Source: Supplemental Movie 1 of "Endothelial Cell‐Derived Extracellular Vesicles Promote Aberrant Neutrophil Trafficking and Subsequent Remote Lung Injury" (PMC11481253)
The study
The authors use a mouse model of sepsis, cecal ligation and puncture (CLP), with patient samples and cell experiments, to study how neutrophils (PMNs) move across blood vessel walls and whether this relates to lung injury.

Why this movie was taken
It is the control recording, from a mouse given sham surgery (cecum exposed but not ligated or punctured), for comparison with CLP mice. Lungs of anaesthetised, living C57BL/6J mice were imaged by confocal intravital microscopy about 12 h after the operation. In the figure legend, PMNs labelled with injected anti-Ly6G antibody are green, and the pulmonary microcirculation labelled with anti-CD31 (endothelium) is red; these are display colours. Single panel. The methods give 30 s between images; the file has 19 frames. A clock is printed top left (00:07:56 in both frames supplied, probably h:min:s, so the start time is unsure). Scale bar 50 µm. The sham identity rests on the file's caption; the colours alone would also fit Movies 2 and 3.

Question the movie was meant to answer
Where are PMNs in the lung microcirculation of a sham-operated mouse, and how, if at all, do they move over time?

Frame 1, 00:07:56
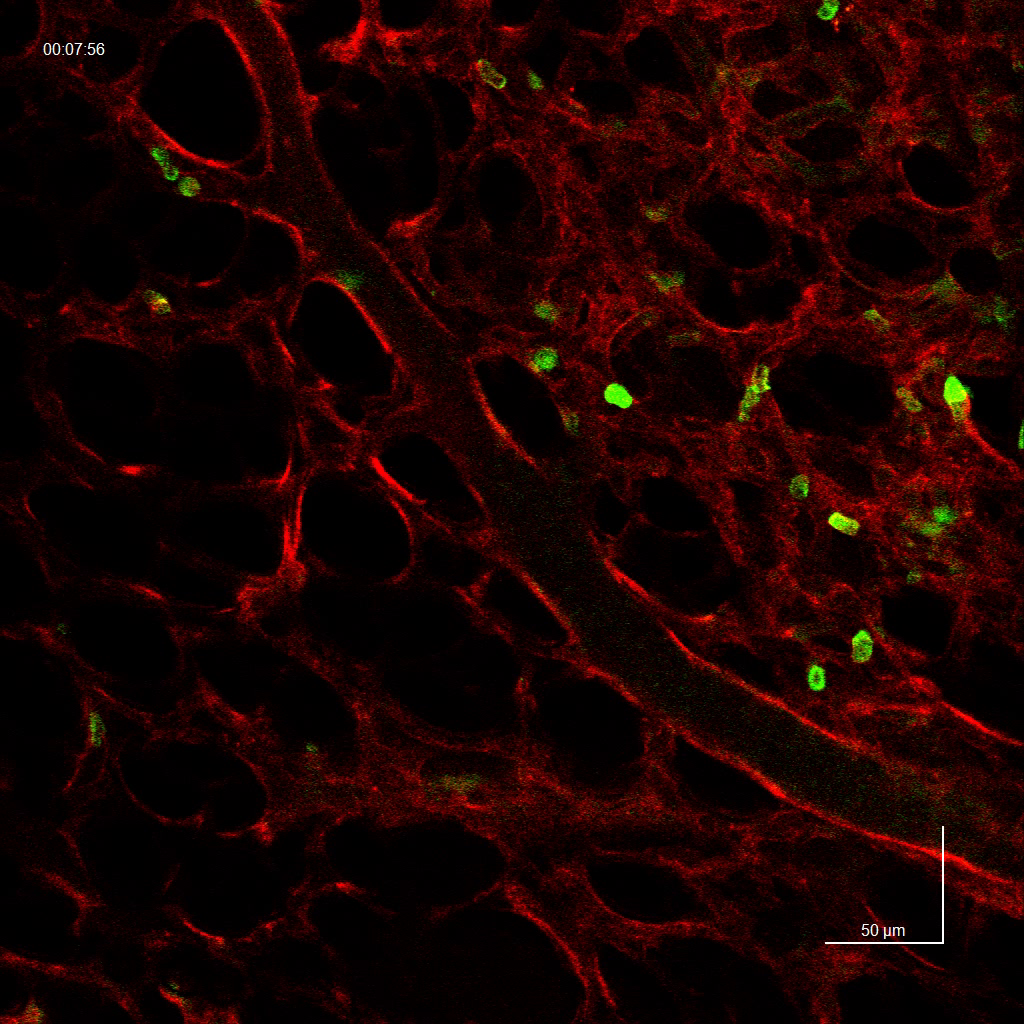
In the lung, blood is spread through dense capillary nets around each alveolus, with CD31 marking the endothelium and the unlabelled alveolar airspaces appearing as voids. A vessel roughly 25-32 µm wide, wider where branches open, crosses the tissue; from one frame, I cannot tell whether it is an arteriole or a venule.

Mouse lung capillaries are known to be under 5 µm across, narrower than a neutrophil, so PMNs must deform and linger there even in health [PMC12126238], forming a "marginated" pool. In sepsis, activated PMNs can stiffen, adhere and cross the endothelium. This sham recording asks how PMNs are placed and move without that infection, though surgery and anaesthesia remain.

Here, about two dozen Ly6G-labelled PMNs sit mostly singly in the capillary-rich septa. The large vessel holds a faint one near its wall, and a short chain of PMNs sits in a side branch. Some septal PMNs are rounded, with Ly6G outlining the cell surface; others are rods about 10-15 µm long, probably squeezed to fit capillaries. Their abundance on one side of the vessel may partly reflect the optical plane grazing more capillary sheet there. No obvious large aggregates or airspace filling appear, which fits a resting marginated pool, but one optical section cannot prove that every PMN is intravascular, nor show which are moving.

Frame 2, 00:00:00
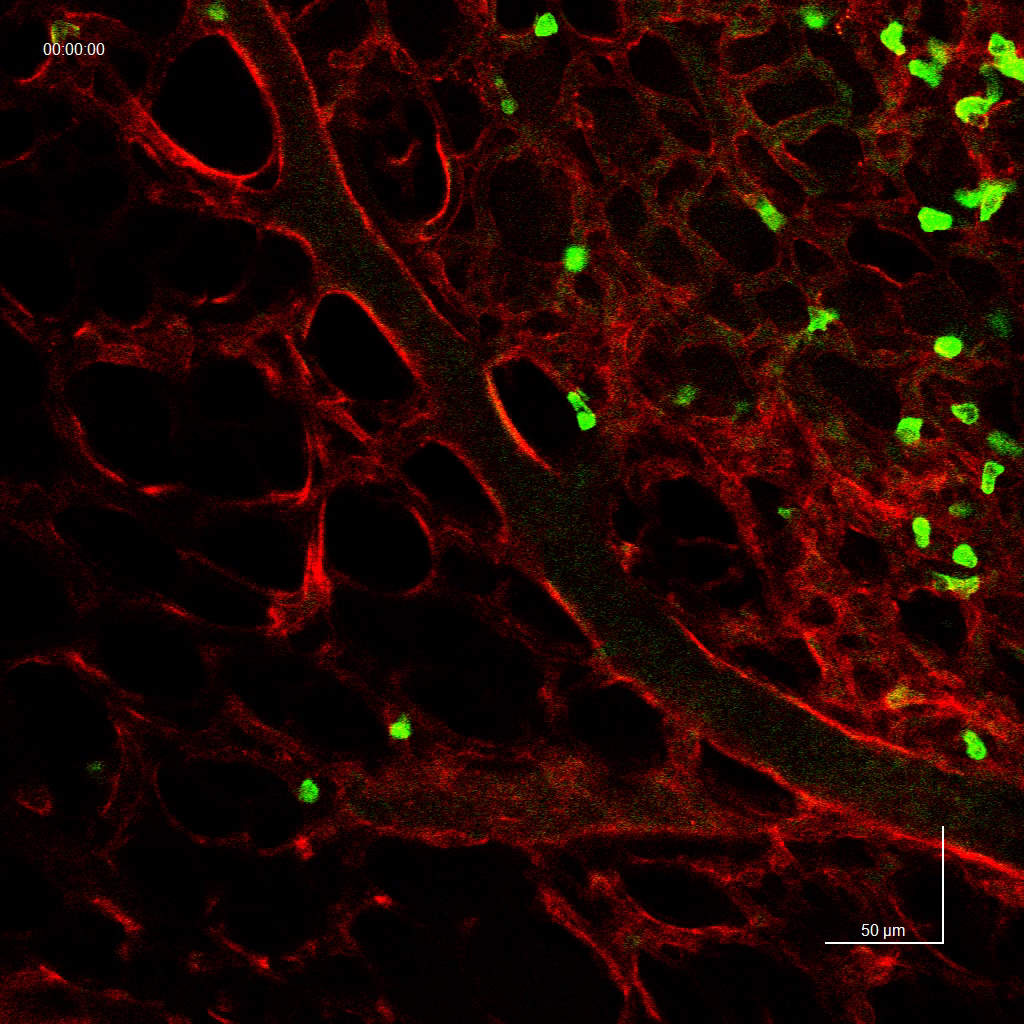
The sham lung's PMNs are differently placed eight minutes apart, but this pair of images alone cannot show how much of that is turnover. This clock reads zero, so the first frame was apparently the later time point, and the changes run from here to 00:07:56. Over that time the large vessel and its neighbouring alveoli persist, shifted by about 10 µm. The capillary-rich septa beyond them change outline, so the optical plane there probably cuts a different capillary sheet; PMNs crowding the upper septa now, and absent later, may simply lie out of that plane.

Where the alveoli do match, the comparison is firmer. Two rounded PMNs across the large vessel are absent later. A touching pair beside the alveolus next to the large vessel has a dim, small counterpart at the same wall at 00:07:56, so at least one of these cells may stay. Release by flow and long retention could therefore coexist, though frames eight minutes apart cannot reveal speeds or paths.

PMNs here are brighter, with some bent or elongated as if squeezed. The later dimming may be bleaching or focus rather than Ly6G loss. Small groups of neighbouring PMNs here qualify my earlier "mostly singly", but no transmigration is demonstrated.

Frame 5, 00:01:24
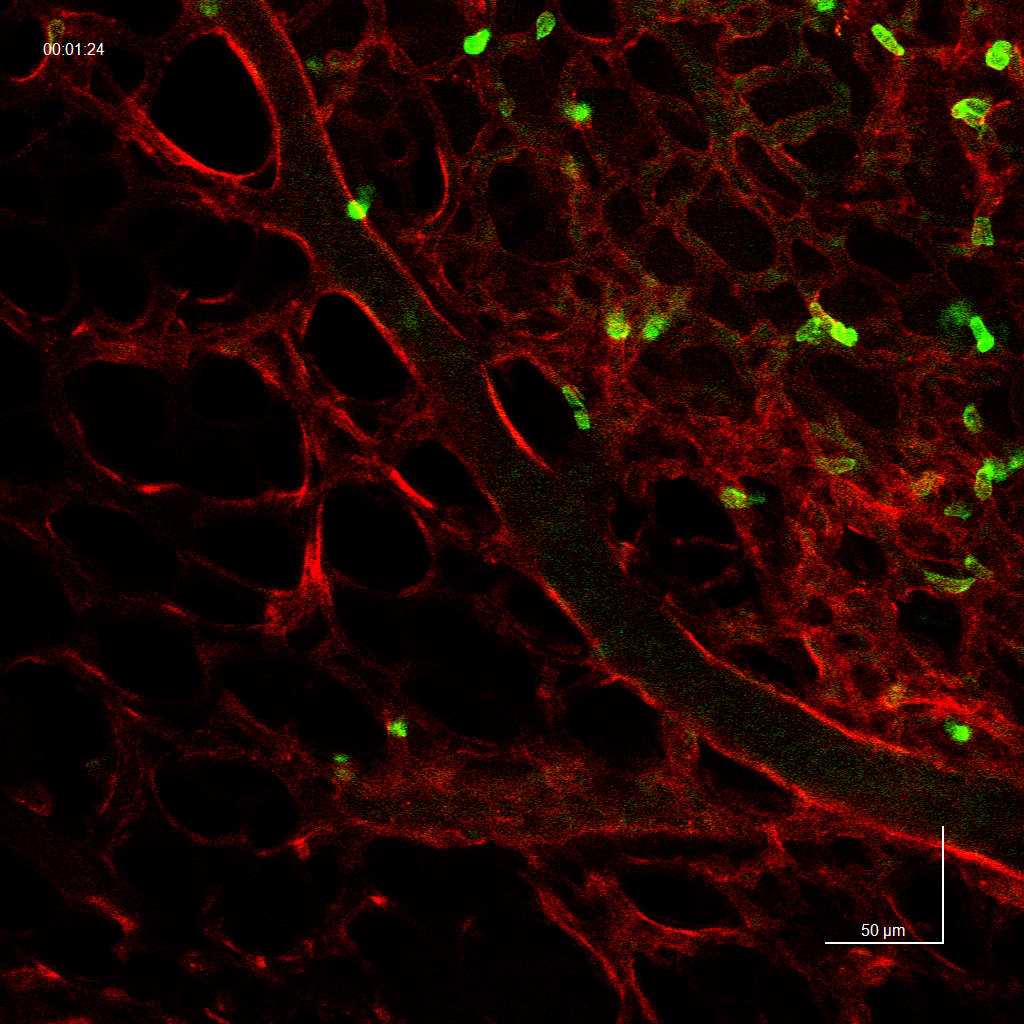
The sham lung is holding some PMNs in place while releasing others within one imaging interval, so the marginated pool is mixed. Because the alveoli and vessel barely shift here, cells can be matched. The pair beside the alveolus next to the large vessel, a lone cell across the vessel and a branched PMN at a capillary junction all stay for 84 s, while several rounded septal PMNs vanish within 28-56 s. Others arrive, including one lodging beside the branched cell. Brief stops and sudden clearance fit narrow segments trapping cells until pressure or shape change frees them, though some may leave the optical plane.

One PMN appears at the large vessel's wall and holds position for at least 28 s, probably adherent. A bright PMN lay in the lumen about 26 µm away one image earlier, so this may be that cell arresting. Its blurred part seems to overlap the wall, but one section cannot show crossing. A fainter, blurred signal in the lumen shifts about 7 and then 11 µm along the vessel in successive intervals, possibly a PMN crawling on out-of-focus endothelium, far slower than free flow.

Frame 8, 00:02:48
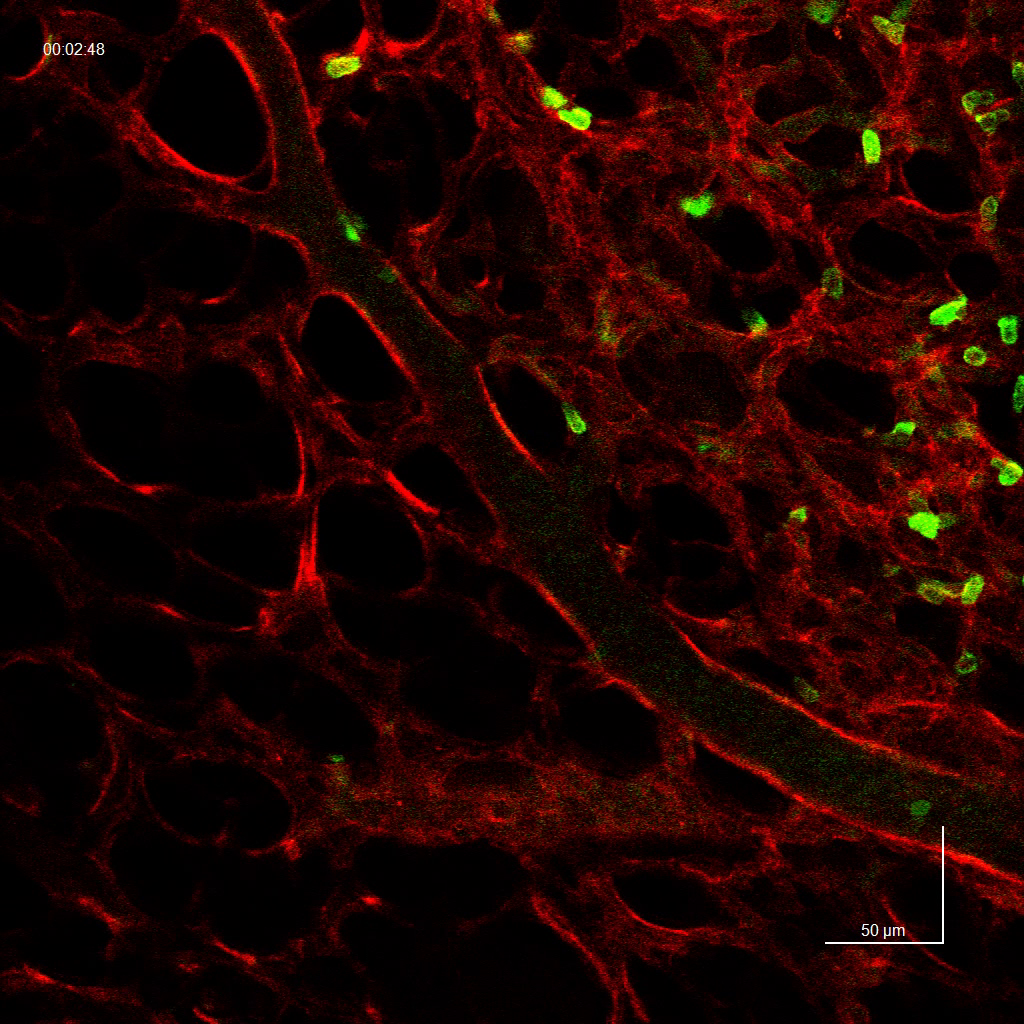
The sham lung keeps passing PMNs through its capillaries, with stops ranging from seconds to minutes. For the first 56 s the septa stay in register: one rounded PMN lodges between alveoli and is gone 28 s later, others arrive, and the branched junction group loosens. In the last 28 s the septal capillaries and airspaces change outline, probably from a different inflation or depth, so the wholesale PMN replacement there cannot be read as clearance. One PMN is clearly retained through that change: beside the alveolus next to the large vessel, the pair merges into one long outline and a single cell stays at the same wall. Across the large vessel, the long-held lone PMN fades to a faint spot, already dim by 00:02:20, so release, bleaching and loss of focus are all possible.

The large vessel's wall PMN holds for another 56 s, then lies about 8 µm farther along the wall. Adhesion followed by slipping would fit, but the plane change could account for it; crossing is not shown. In the lumen, a faint signal continues in the direction it had been taking, pausing for 28 s, lying about 17 µm farther on as a clearer ring, then pausing again. Net progress since 00:00:28 is about 38 µm in 140 s, which fits stepwise crawling if this is one cell; the longest step, where its appearance changes, is where two cells could be confused.

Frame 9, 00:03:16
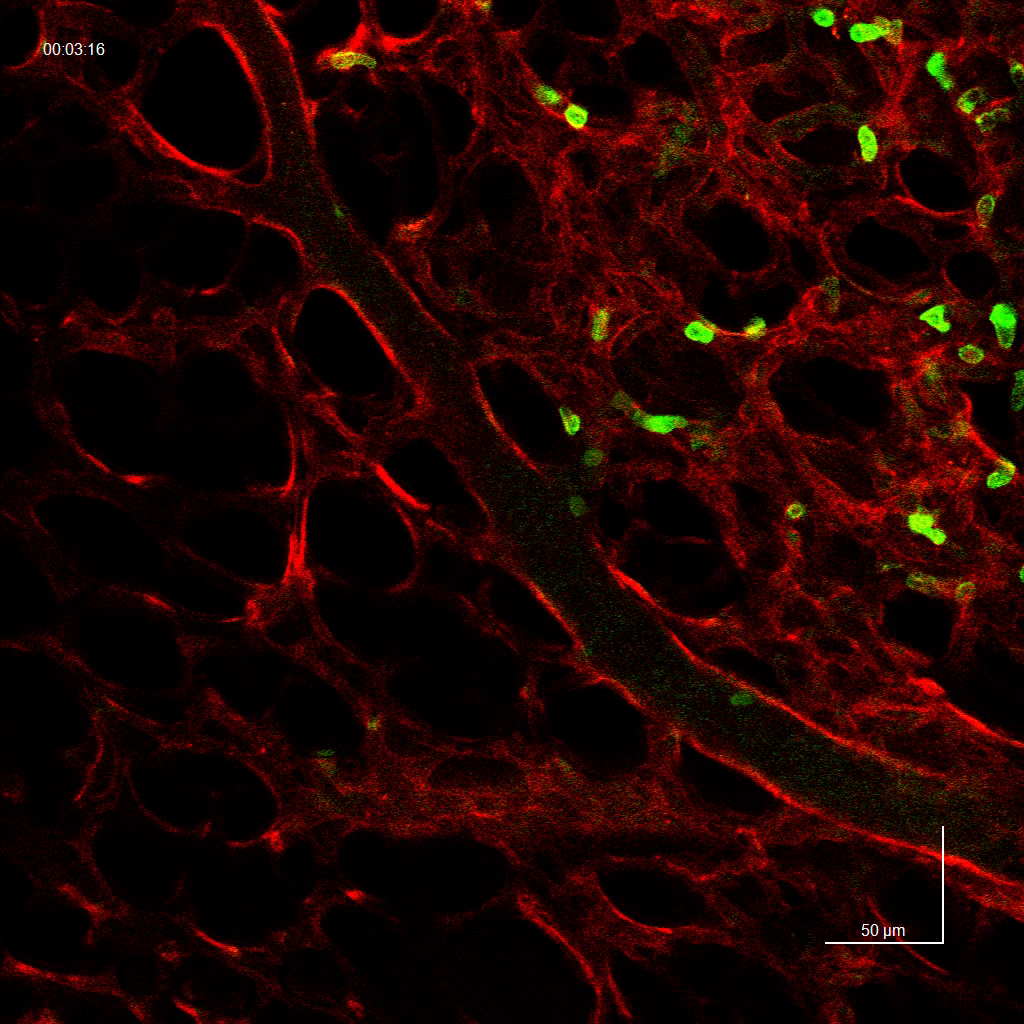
The sham lung's capillary bed is holding most of its PMNs while trading a few. Because the septa stay nearly in register, shifting about 2 µm, and the alveoli across the vessel about 5 µm, this turnover is easier to read than the last. The pair beside an upper alveolus, the rod in the upper septa and the cell beside the alveolus next to the large vessel all stay. Several septal PMNs vanish, while others lodge by alveoli, including one stretched to about 20 µm, probably moulded by a narrow capillary. A retained PMN goes from rod-like to bent, which fits deformation in place.

The large vessel's wall PMN is largely gone, leaving a small Ly6G-positive speck close to where it first adhered. Detachment that leaves a tethered fragment would fit, as would most of the cell moving out of the optical plane; crossing is not excluded. The faint lumen cell that had been advancing along the vessel is no longer visible, so it has left this plane or been carried off. Two new faint cells lie where the wall seems to open toward the capillaries, perhaps a branch, but flow direction remains unknown.

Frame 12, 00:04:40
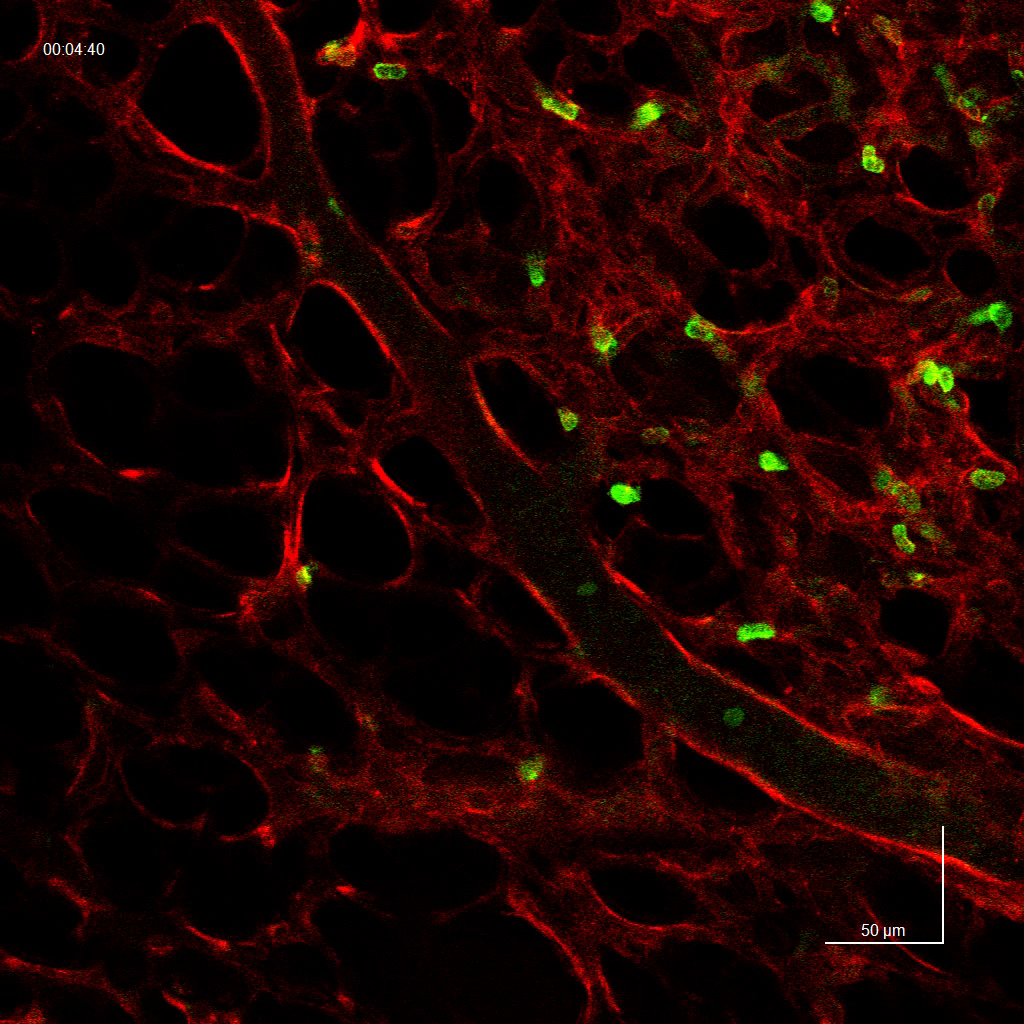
The sham lung's capillaries seem to trap PMNs repeatedly at the same sites while long-held cells change shape in place. The stretched PMN is absent 28 s after the last frame; a PMN with nearly the same outline then occupies that segment, leaving only a faint signal now. A second cell moulded by the same capillary would fit, but so would one cell leaving and re-entering focus. One PMN lodges beside an alveolus for at least 28 s, then leaves; the bright cell now about 30 µm away may be it or another.

The cell beside the alveolus next to the large vessel still holds, but dimmer. The upper septal rod, also retained, becomes waisted, then bent, shifting about 5 µm, consistent with slow squeezing. Across the large vessel, another arrival stays at least 56 s.

At the large vessel's wall, the small speck left where a PMN had adhered stays in place for another 84 s. A bright round PMN sits at that spot for one image only, then the speck alone remains, so a passing cell probably touched down briefly on the same patch of wall. Its round shape suggests capillary confinement causes the elongation in septa. Faint lumen cells keep changing; flow direction and crossing remain unresolved.

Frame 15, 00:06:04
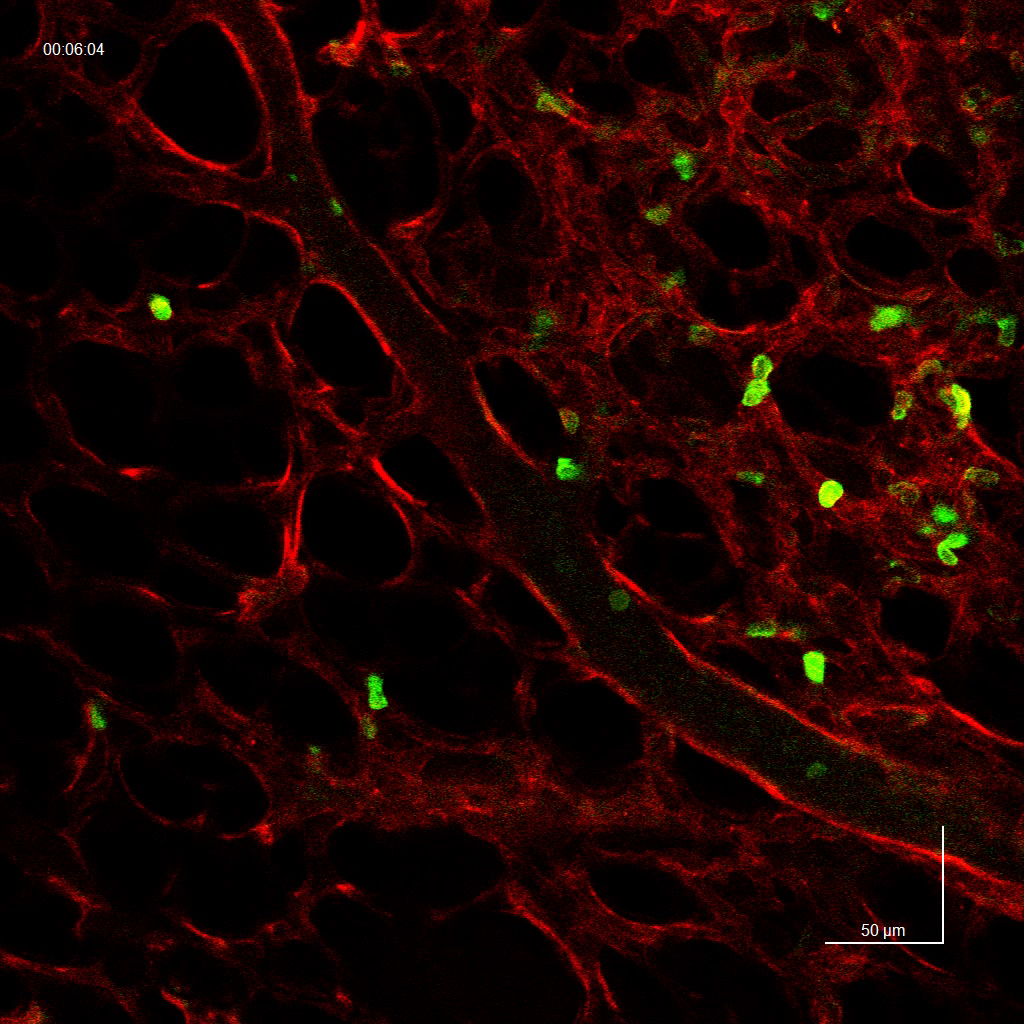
The sham lung's capillaries briefly queue PMNs, and these queues can clear. Between two airspaces, one bright PMN is joined by a second within 28 s and a third within 56 s. In the next 28 s the group disperses, leaving one dim cell, while the airspaces stay in register. A temporary blockage that flow and cell deformation relieve would explain this better than stable PMN-PMN adhesion, though some cells may have left focus. Just above, two touching PMNs (or one deeply waisted cell) lodge in a septum that held a single PMN about a minute before, and stay for at least 56 s. Nearer the large vessel, a bright PMN lodges for one image and is gone 28 s later.

Some long-held cells persist, though dimmer: the rod beside the large vessel, a rod-like cell by an upper alveolus and the cell beside the vessel's neighbouring alveolus. The upper septal rod that had been bending does not: it is still lodged at 00:05:36, nearly three minutes after it was first seen there, and is gone now.

A new PMN stays at least 56 s where the large vessel's wall seems to open toward capillaries, so it is probably lodged or adherent; crossing is not shown. The small speck on that vessel's wall also remains. Rounded lumen cells keep changing within 28 s, favouring separate passing cells.

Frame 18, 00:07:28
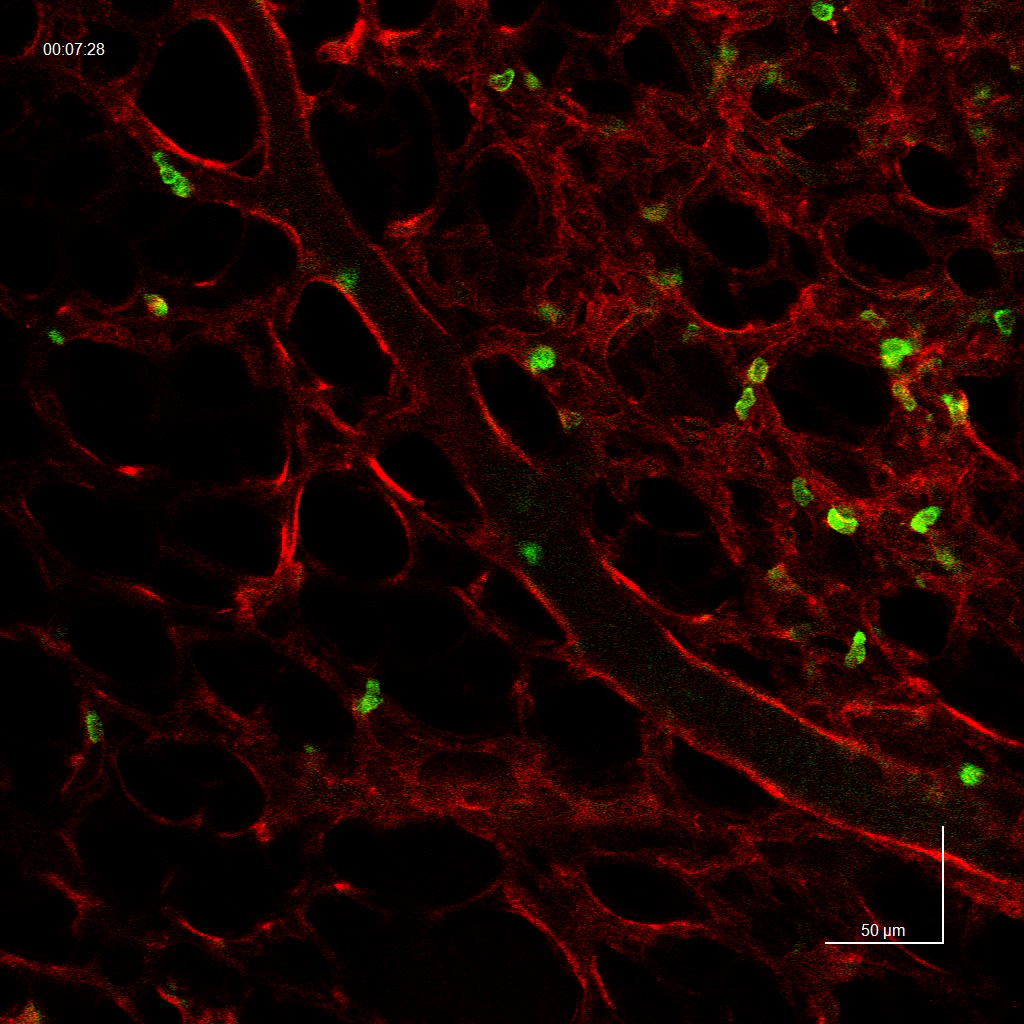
The sham lung's capillaries release long-held PMNs while others deform and apparently squeeze onward. One bright septal PMN holds for 56 s, becoming notched, then lies about 12 µm away as a crescent. Another, nearer the large vessel, goes from blocky to notched, then narrow, about 14 µm farther on. The airspaces shift only about 1 µm, so slow, stepwise passage through tight segments fits, although replacement by new cells is possible.

The touching pair separates into two outlines, settling my earlier doubt: these are two PMNs without stable adhesion, and both remain. Near the large vessel, two PMNs lodge at 00:07:00 where one had stopped at 00:05:36, and both are gone 28 s later, so this site fills and empties repeatedly.

The rod-like cell by an upper alveolus, held for over three minutes while creeping about 10 µm and dimming, has left its site. The rod beside the large vessel, the PMN at the wall opening (held for at least 112 s) and the speck on the large vessel's wall have also gone; a faint cell now in the lumen may be unrelated. The cell beside the neighbouring alveolus still holds.

PMNs also arrive along a side branch of the large vessel and stay at least 56 s, extending into a lobed chain, probably two cells lodged or adherent. Crossing is not demonstrated.

